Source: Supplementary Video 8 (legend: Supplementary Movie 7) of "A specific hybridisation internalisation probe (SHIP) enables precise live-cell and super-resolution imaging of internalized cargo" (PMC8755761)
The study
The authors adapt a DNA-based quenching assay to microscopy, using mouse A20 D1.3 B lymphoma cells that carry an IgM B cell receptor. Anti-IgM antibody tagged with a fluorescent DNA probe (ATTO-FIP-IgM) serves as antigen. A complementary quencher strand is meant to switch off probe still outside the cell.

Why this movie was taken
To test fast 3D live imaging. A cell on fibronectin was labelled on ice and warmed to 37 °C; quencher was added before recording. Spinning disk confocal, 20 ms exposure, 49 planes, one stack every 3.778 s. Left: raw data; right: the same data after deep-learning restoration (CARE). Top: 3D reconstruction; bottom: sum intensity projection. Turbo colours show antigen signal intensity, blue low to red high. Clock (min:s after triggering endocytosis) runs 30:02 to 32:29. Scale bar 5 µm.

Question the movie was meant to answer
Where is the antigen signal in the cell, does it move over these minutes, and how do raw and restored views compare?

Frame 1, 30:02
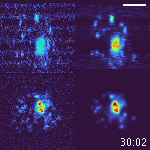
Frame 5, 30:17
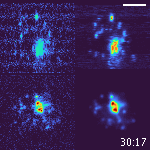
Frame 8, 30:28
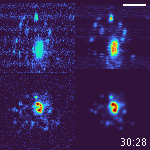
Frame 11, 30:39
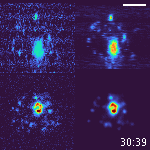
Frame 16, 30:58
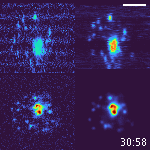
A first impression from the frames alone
Pool height and lower-carrier movement reverse together while the upper punctum keeps its height. Seen: the pool sinks about 0.7 µm by about 30:47, while the lower carriers move away from it in projection. The pool then rises about 1.4 µm by 32:29, while those carriers come back 2-3 µm. The upper punctum holds its height, so stage or focus drift is a poor explanation. The reversals fall within about 10 s of each other. Inference: this could be one slow mechanical event, such as a cortical contraction pulse with return flow of cytoplasm, nuclear repositioning, or shear of the cell over its fibronectin attachment. If so, some apparent antigen traffic is passive carriage by the moving cell interior. The background says nothing of such a coupled movement, and one reversal in one cell does not establish an oscillation.

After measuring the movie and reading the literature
Antigen pool dips while basal vesicles swing out
In one B cell, the main store of swallowed antigen sank about half a micrometre and rose again while two vesicles near the cell floor swung outward and came back, but a chance test does not show that the two movements are linked.

The test that matters most came out against the claim. The pool of swallowed antigen and two basal vesicles both reverse direction, but a joint chance test does not link them (p = 0.31). Tests of cause (membrane, nucleus or actin labels, inhibitors, beads, a second 3D cell) cannot be run on this material. Everything below is one cell and one excursion.

The movement itself is real. The pool drops about 0.6 µm, mostly in one step near 30:13-30:17, stays low until 30:47, returns, pauses, and ends about 1.4 µm above its low point. Raw and restored panels agree, and both edges of the pool shift. Of the carriers tracked, two basal ones go out and back: one by 1.6 and 3.1 µm, turning at frame 15; the other by 1.1 and 2.4 µm, turning at frame 16, though its height is less secure. The bright top vesicle does not dip, but slides 1.4 µm sideways. Between frames 13 and 31 the pool and three neighbours rise 0.8-1.5 µm while another vesicle sinks 0.9 µm and the top one stays. Focus drift cannot do this.

The timing is loose. The vesicles turn 8-15 s after the pool, and smoothly where the pool moves in steps. Only one of the two stands out against its own shuffled steps (p = 0.018 and 0.20, uncorrected). Side vesicles and the top vesicle turn sideways much later.

Does the cell simply roll? Rotation predicts left-out vesicles worse than a plain shift in seven of eight overlapping intervals and better in one. The test works: planted rotations of 5-15 degrees were found in 85-100% of trials, and changing the height scale by 20% did not alter the outcome in the four intervals rechecked. Sideways motion depends on height, and shear helps in four of five intervals but fails in the longest. I favour a non-rigid rearrangement of the interior plus ordinary vesicle transport (about 50%), with independent movements turning by chance close behind (38%).

The other movies are single planes and cannot test height. In all four cells the contents move: the pool follows the outline in movie 2, the nuclear void shifts in two Rab movies, and the LysoTracker cluster drifts slowly without a clear reversal.

The source paper uses the movie as a speed demonstration; Fig. 5, the text passages and the supplement do not describe this motion. Nuclear-groove rotation in B cells is published, as is carriage of organelles by moving cytoplasm in egg extract. What is left is a modest caution: vesicle tracks in round lymphocytes should be checked against motion of the cell interior.

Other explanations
1. Independent vesicle traffic plus independent pool drift, turns coinciding by chance: about 38%. For: p = 0.31 and 0.34, low stepwise correlations, staggered turns. Against: A and B turn within one frame of each other; three carriers rise with the pool.

2. Rigid rotation or rolling: about 5% as the whole account. For: in-sample residuals fall 19-51% with fitted tilts of about 5-16 degrees, and rotation does win in 1 of 8 intervals (frames 21-32: 152.8 vs 178.8). Against: loses in the other 7, and the planted-rotation control shows the test would find it.

3. Simple shear over the attachment: a part of the leading reading. Lowers left-out error for y in 4 of 5 overlapping intervals (18.5 to 13.3; 129.6 to 90.2), worse in the longest (281 to 319).

4. Cortical contraction pulse with return flow: about 4%. No membrane, actin or nuclear label and one excursion only; cannot be tested here.

5. Focus or stage drift, restoration or display artefact: about 3%. Opposite and absent height changes in the same stack, raw/restored agreement and shift of both pool edges speak against it.

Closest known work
Nearest opened: PMC8863768. B cells activated on antigen-coated surfaces rotate the nucleus and its groove with the MTOC, depending on actin and microtubules. Same: the region where late endosomes gather moves in B cells. Differs: directed to immobilised antigen, sampled every 2 min over tens of minutes; no antigen carriers tracked against it. Left as new: a down-and-up pool excursion within about 2 min in one cell on fibronectin with soluble antigen, with basal carriers going out and back around the same time; link unproven.

PMC7759381 (opened): in frog egg extract organelles, microtubules, ER and actin move together with asters and deform like a gel. Same principle of carriage; different system.

PMC4197085 (opened): F-actin oscillations and MTOC repositioning in migrating fish leukocytes; no endosomes.

PMC13015778 (not opened): cargo co-migration with moving microtubules, proposed. PMC8982894 (not opened): periodic cortical contraction waves in mouse embryo cells.

PMC8755761 (source, passages read): not reported.

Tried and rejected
Coupling as a statistical result: not supported. Rigid rotation: rejected as sole cause, with positive control. Uniform z drift: rejected. Restoration-only effect and brightness redistribution: rejected. First membrane segmentation of movie 2 failed and was discarded; a radial profile worked. Late nuclear-void values in the Rab5 movie are unreliable as the void leaves the plane. B's and F's heights are not secure. Not possible here: membrane, nucleus, actin labels, inhibitors, fiducials, a second 3D cell.

